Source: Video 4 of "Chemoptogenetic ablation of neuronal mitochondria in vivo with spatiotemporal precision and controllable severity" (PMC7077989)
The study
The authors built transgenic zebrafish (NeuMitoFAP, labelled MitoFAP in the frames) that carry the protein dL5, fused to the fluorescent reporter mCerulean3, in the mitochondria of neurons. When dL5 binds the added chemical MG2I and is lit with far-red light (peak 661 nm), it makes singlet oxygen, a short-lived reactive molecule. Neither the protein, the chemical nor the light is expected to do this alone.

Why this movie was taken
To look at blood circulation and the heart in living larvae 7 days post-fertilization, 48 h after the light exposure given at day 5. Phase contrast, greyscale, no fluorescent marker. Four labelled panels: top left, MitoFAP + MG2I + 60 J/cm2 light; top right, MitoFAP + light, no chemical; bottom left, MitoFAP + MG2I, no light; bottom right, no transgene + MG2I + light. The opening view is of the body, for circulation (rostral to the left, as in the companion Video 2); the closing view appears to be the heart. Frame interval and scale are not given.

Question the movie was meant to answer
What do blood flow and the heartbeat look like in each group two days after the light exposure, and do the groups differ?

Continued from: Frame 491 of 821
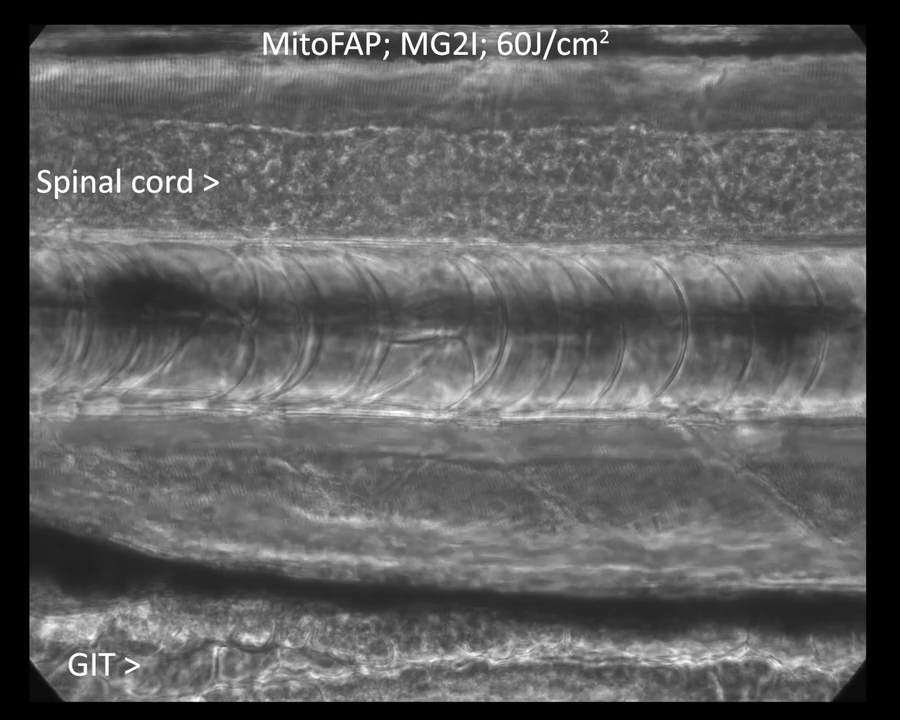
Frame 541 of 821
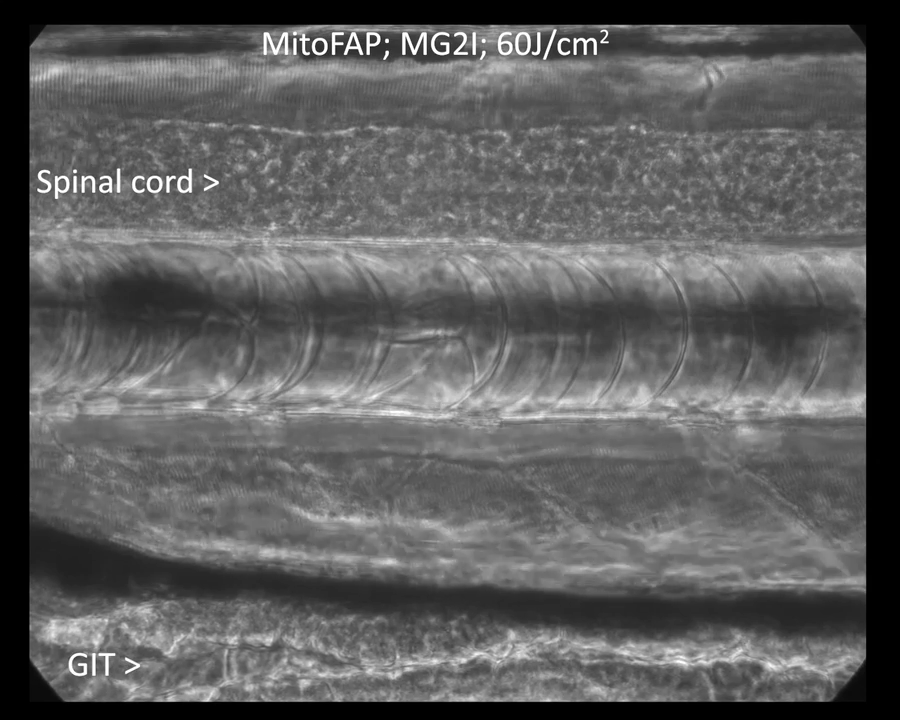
The gut wall of this MitoFAP + MG2I + light larva is still drawing together rather than coming to rest. Its headward end keeps sliding tailward by about 5% of a muscle segment and its tailward part headward by about 2%, at much the same pace as before. The dark creases along its upper lining toward the head flatten meanwhile, probably because the lining is pulled along, or slides out of focus, rather than because the muscle has relaxed. No travelling wave appears.

Blood continues to pass above the gut and beneath the notochord. Intersegmental vessels are perfused as well: in the dorsal muscle above the cord, a short paired outline alternates between faint and sharp because it is the upper end of such a vessel, where cells move down toward the cord. Lower down, the same vessel runs beside the oblique muscle boundary below the notochord, which is why that line changes while other segment boundaries do not.

The spinal cord granules remain fixed.

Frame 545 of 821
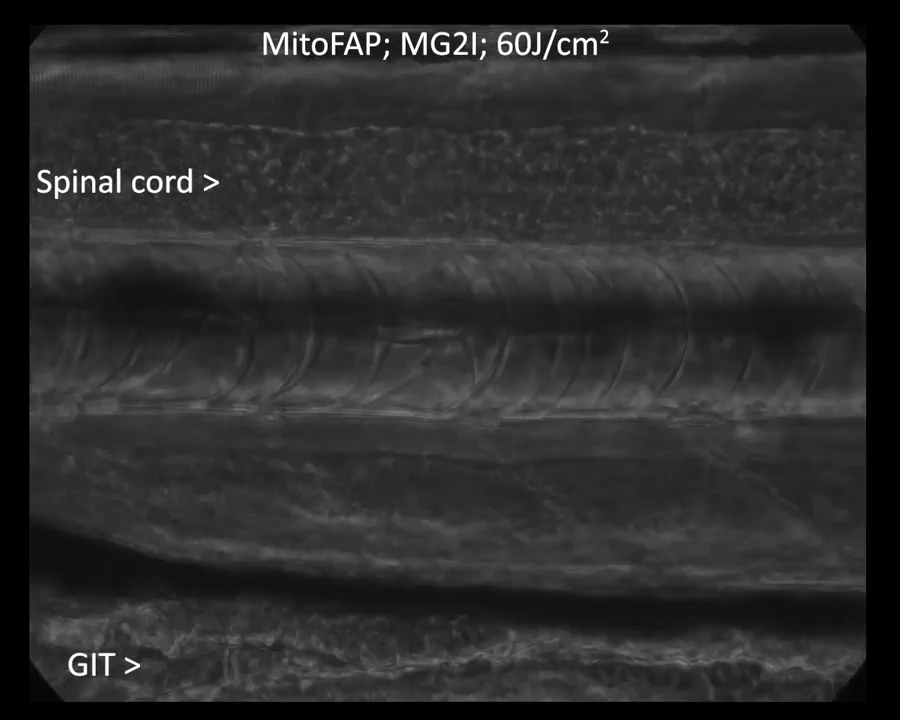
The larva shows no clear biological change here, because this trunk view is fading out. Spinal cord, notochord, muscle and gut all dim together within a few frames, so the loss of muscle banding and of the vessel outline above the cord does not mean that fibres lost order or a small vessel emptied. Streaks above the gut still differ slightly before the dark takes over, in keeping with the blood flow seen earlier, but the fading limits what this adds. The cord granules and gut creases hold their places.

This MitoFAP + MG2I + light larva therefore leaves the view with a heavily granular spinal cord, yet with blood moving and a gut that can still move. That fits injury confined largely to neurons, with the heart still pumping. Its flow looked neither slower nor less regular than in the controls: in the four-larva trunk view its vein speed and aortic pulse spacing fell inside the control range, although each group is represented by one larva.

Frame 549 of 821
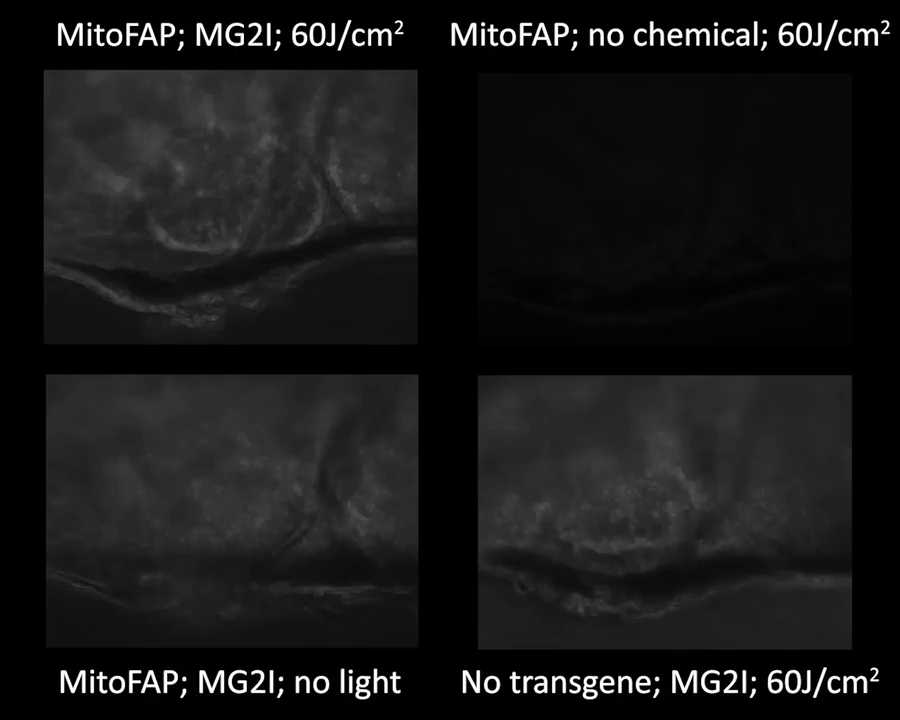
The view moves from the trunk of one larva to what is probably the heart region in all four, so the changed picture is not a change in the animals. In the MitoFAP + MG2I + light larva, rounded, thin-walled outlines with granular contents lie just inside the ventral body wall, probably the ventricle with the atrium or the heart's inflow region beside it. The no-transgene larva has a similar rounded structure. In the no-light larva the outlines are less distinct, and the no-chemical larva is still too dark to judge.

In zebrafish, a failing heart often lets fluid swell the pericardial sac. No obvious ballooning separates the heart from the body wall in the combined-treatment larva, which would suit the blood flow seen in its trunk, though the sac's borders are uncertain.

No wall has visibly moved over these first dim moments, which are too brief to show whether any heart is beating or how the groups compare.

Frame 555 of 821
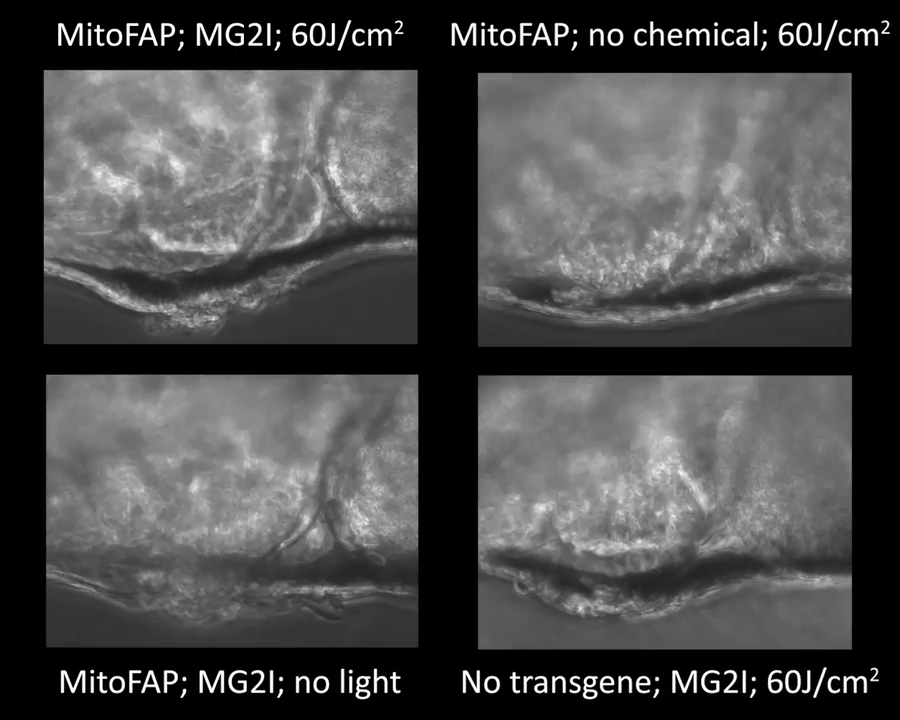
The heart of the no-chemical larva is probably beating. Granular tissue just inside its ventral body wall first leaves a dark gap toward the tail, then spreads across that gap within a few frames, while the body wall stays still. Brightening alone would not fill a gap, so a chamber wall, or blood filling a chamber, probably moved there. I cannot yet say which chamber, or whether it was contracting or refilling.

In the MitoFAP + MG2I + light larva, the rounded outlines persist, but the borders of the tailward one shift and its clear interior narrows. This fits a chamber changing volume, as the trunk blood flow predicts, though the fade-in makes it less certain. The no-transgene larva's granular outline also changes shape; the no-light larva shows less.

The dark band between heart and body wall is probably pigment along the belly rather than pericardial fluid, since it is darker than the clear water outside the larva, so its width says little about swelling. The heart of the treated larva sits close against it, as in the no-transgene control, with no clear space around it. Less than a clear beat cycle is visible, so rates cannot be compared.

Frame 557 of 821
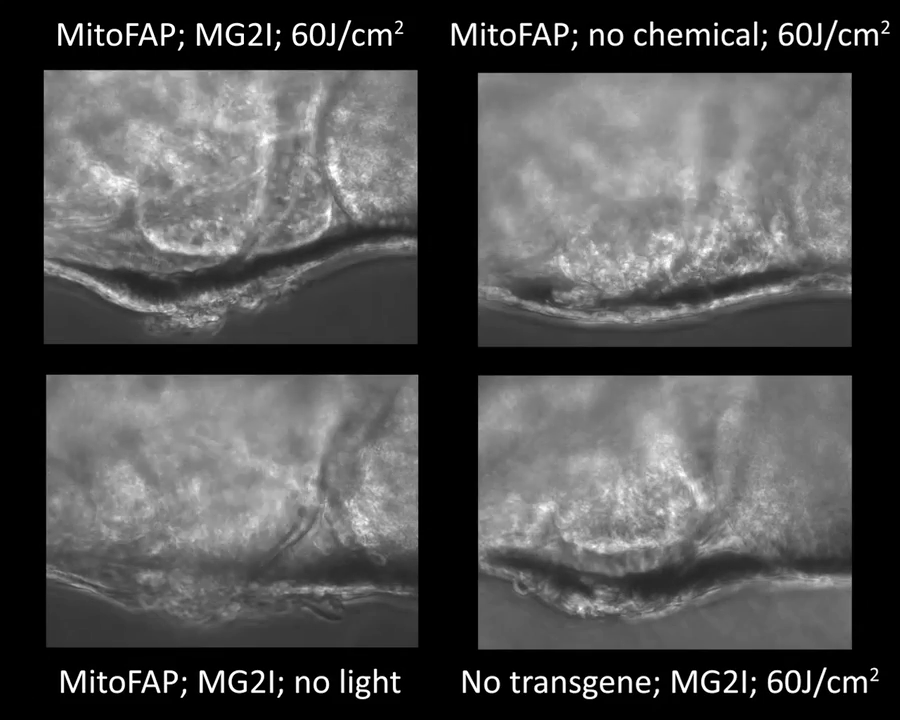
Hearts are now probably beating in all four larvae. Brightness has settled, so the fade-in no longer explains the moving chamber borders, and the ventral body walls beside them stay still. In the MitoFAP + MG2I + light larva, the headward chamber, probably the ventricle, gains a more rounded outline, while the tailward wall of its neighbour, probably the atrium, bulges toward the tail and belly. That supports a working heart beside injured neural tissue, as expected of cardiac muscle and pacemaker cells lacking dL5.

The no-light larva, whose heart I earlier thought moved less, clearly changes too: the bright wedge between its forked dark folds shrinks and the folds shift. The no-transgene chamber becomes rounder, and granular tissue in the no-chemical heart rearranges only modestly.

Each heart was probably caught at a different point in its cycle, so these unequal movements do not show that one beats more strongly. Neither rate nor the order of atrial and ventricular contraction can be read yet.

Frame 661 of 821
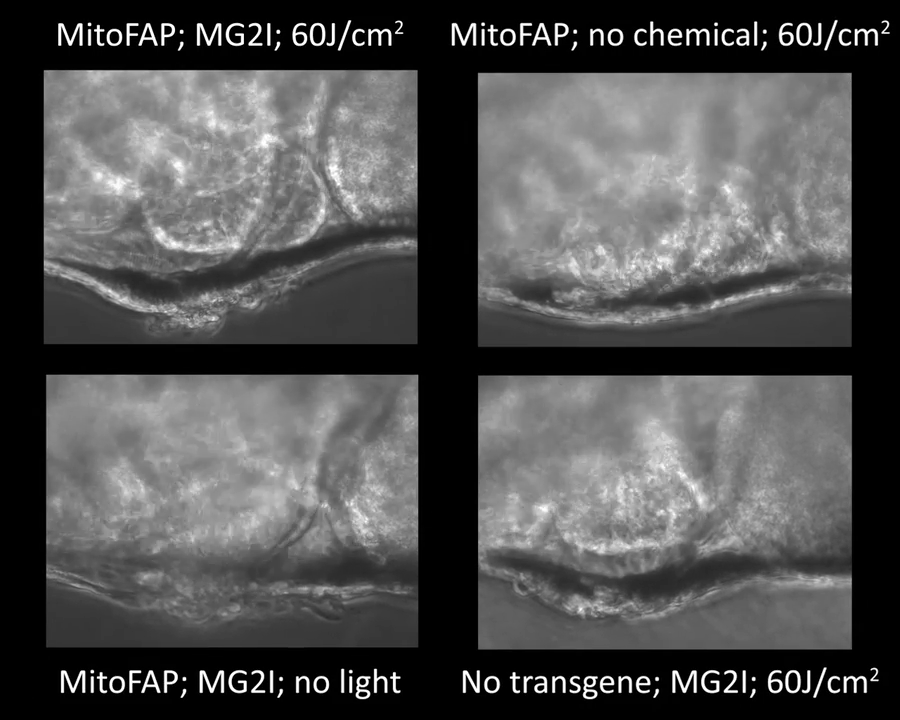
Hearts are beating repeatedly and regularly in all four larvae: chamber borders move away and return while the body walls stay still, as contraction and refilling require and drift would not produce. The spacing is about 14.1 frames per beat in the MitoFAP + MG2I + light larva and about 12.8, 13.0 and 11.6 in the no-chemical, no-light and no-transgene larvae, so each completes seven or more beats here. The treated heart is the slowest of the four, by roughly 8 to 18%, but one larva per group cannot show that treatment caused this. Its aortic pulse in the trunk view was not slower than the controls'.

In the treated larva, the tailward chamber, probably the atrium, is broad and granular, narrows toward the ventricle, then widens and fills with granular texture again, beat after beat. The granules are probably red cells entering and leaving. The no-light larva's rounded granular chamber fades and reappears as the dark folds beside it shift; the no-transgene ventricle distorts, then regains its outline; the no-chemical tissue flattens and rises.

A regular beat sustained beside injured neurons fits intrinsic pacemaking. Stroke strength cannot be compared, because each heart is seen at a different focus and angle.

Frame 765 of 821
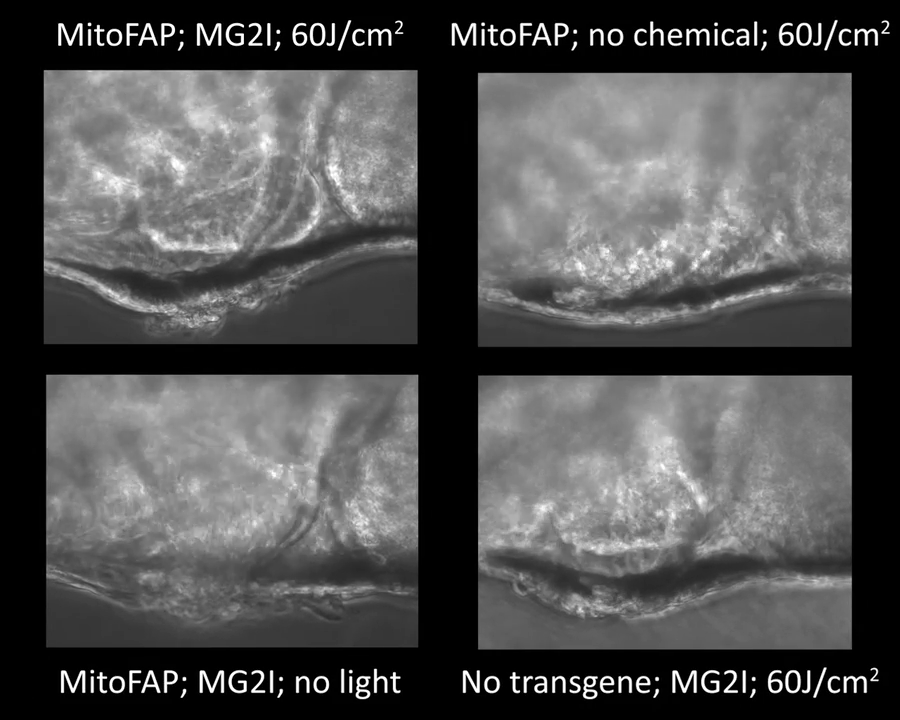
The hearts keep beating steadily in all four larvae, and in the MitoFAP + MG2I + light larva both chambers take part in every beat. The outer wall of the headward chamber, probably the ventricle, moves in with contraction and out with filling, and its ventral wall flattens and rounds. The tailward chamber, probably the atrium, swings by a larger distance at its outer edge, becoming broad and granular, then narrowing to a clearer crescent, probably as red cells leave. The atrium begins to widen slightly before the ventricle, but the outer walls then move nearly together, so a clean alternation of the two is not resolved; one chamber may be pushing or pulling the other.

In the no-light larva, a rounded granular chamber comes into view and fades about every 13 frames, and the dark folds behind it open and close with it. The no-transgene chamber changes its lower border, and the no-chemical granules rearrange, each at its own regular spacing. Some granularity may be the ventricle's inner muscle ridges (trabeculae) rather than blood alone.

The treated beat stays near 13.9 frames, against 11.6 to 12.8 in the controls. Pumping therefore persists, with a steady rhythm, beside neuronal injury.

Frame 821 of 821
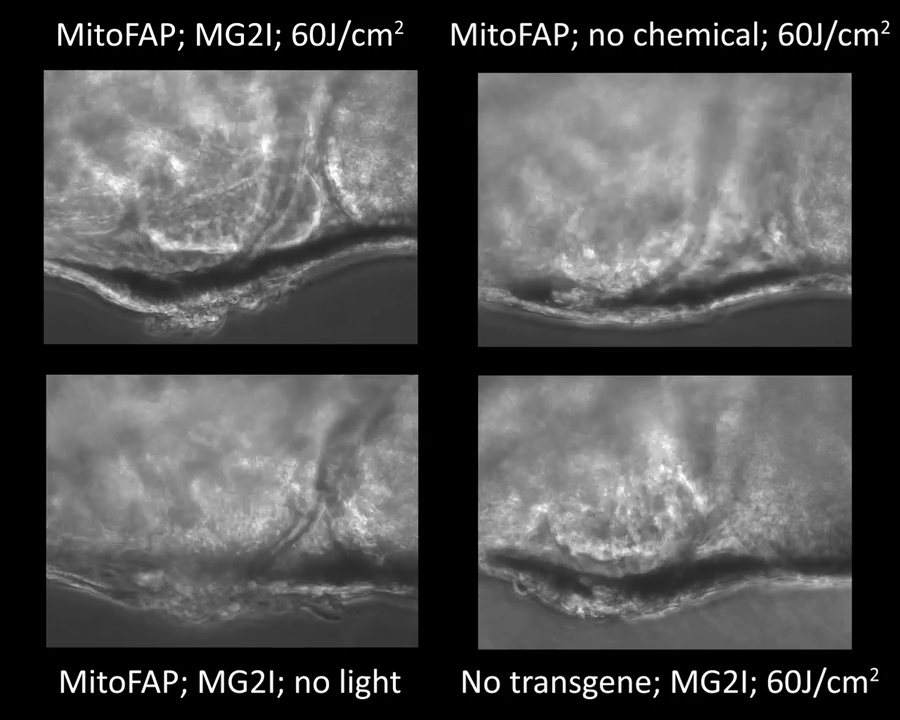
The hearts keep pumping to the end, and each is regular. In the MitoFAP + MG2I + light larva, the same states recur in order on every beat: the ventricle drawn in with a flatter wall, a narrow, clear atrial crescent, then a rounded ventricle beside a broad, blood-filled atrium. One cycle takes about 14 frames to the last, against about 12.5, 13.0 and 11.8 in the no-chemical, no-light and no-transgene larvae. Successive treated beats over the whole heart view differ by only about 0.2 frame, so injury to neurons has left no visible irregularity of rhythm.

The no-chemical heart resolves into two probable chambers split by a slanting boundary. The tailward one, probably the atrium, fills with cells and empties. The no-transgene chamber's border also keeps changing.

Heart function and trunk flow thus persist in the treated larva despite its granular spinal cord, consistent with largely neuronal injury and intrinsic cardiac pacemaking. The slightly longer beat could reflect lost nervous drive, but could equally be difference between individuals. Output per beat remains untested.

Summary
A zebrafish heart generates its own beat and pushes red cells through the trunk vessels; nerves mainly adjust the rate. Because dL5 is in neurons, singlet oxygen should injure neurons first and spare heart, vessels and muscle. No frame interval is given, so times are frame numbers.

In frames 1–275, the spinal cord of the MitoFAP + MG2I + light larva is packed with coarse, fixed granules, probably from neuronal degeneration, while the control cords are smoother. Notochords look intact in all four. Blood circulates in all four larvae: tailward in the dorsal aorta, headward in the cardinal vein, and through intersegmental vessels, with a regular aortic pulse.

In frames 277–545, the same recording of the treated larva is replayed enlarged. Flow is clearer there, and the gut lining moves slowly and continuously, its two ends drawing together and its folds changing from before frame 387 to 541.

From frame 549, hearts appear. From frame 557 to 821, all four beat steadily, and in the treated heart the ventricle and atrium both narrow and refill on every beat.

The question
The movie answers the question. Two days after light, combined treatment has abolished neither circulation nor heartbeat. Vein cells in the treated larva move about 0.26 of a muscle segment per frame, inside the control range (0.18 to 0.45), and its aorta pulses every 12.0 frames (controls 11.0 to 12.9). In the heart view it beats every 14.0 frames, against 11.6 to 13.0 in controls. The clear group difference is the granular spinal cord (frames 1–273).

Stroke strength cannot be compared, because the hearts differ in focus and angle. Pericardial swelling cannot be judged from the dark band under the heart, which is probably pigment. With one larva shown per group, modest effects could be missed.

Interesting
1. The treated spinal cord stays granular throughout its visible depth and length. The granules could be dying neurons, swollen mitochondria-rich processes or debris awaiting clearance by microglia. I am confident of the granularity but not its identity. Cell-death staining with neuronal and microglial reporters, followed over days, would test this.

2. The treated gut still moves (frames 283–541). Its muscle may act without nerves, or enteric neurons may have survived or escaped sufficient MG2I or light. I am fairly sure of the movement but not its cause, and no control gut is shown. Imaging dL5-mCerulean3 in enteric neurons and mapping contraction waves against controls would help.

3. The treated heart is the slowest of the four in the heart view, yet its aortic pulse in the trunk view is not slow. Lost nervous drive is possible, but so are different recording moments, temperature or individual variation. I am sure of the beat spacing in frames, but not that treatment changed it. Counting beats in many larvae per group, with and without autonomic blockers, would decide.

4. Muscle beside the injured cord keeps fine cross-banding, probably sarcomeres (frames 279–541), so fibres may stay sound for at least two days even if motor neurons are lost. I am moderately sure, as compression could affect fine stripes. Comparing direct muscle stimulation with touch-evoked movement would separate muscle failure from lost nerve drive.

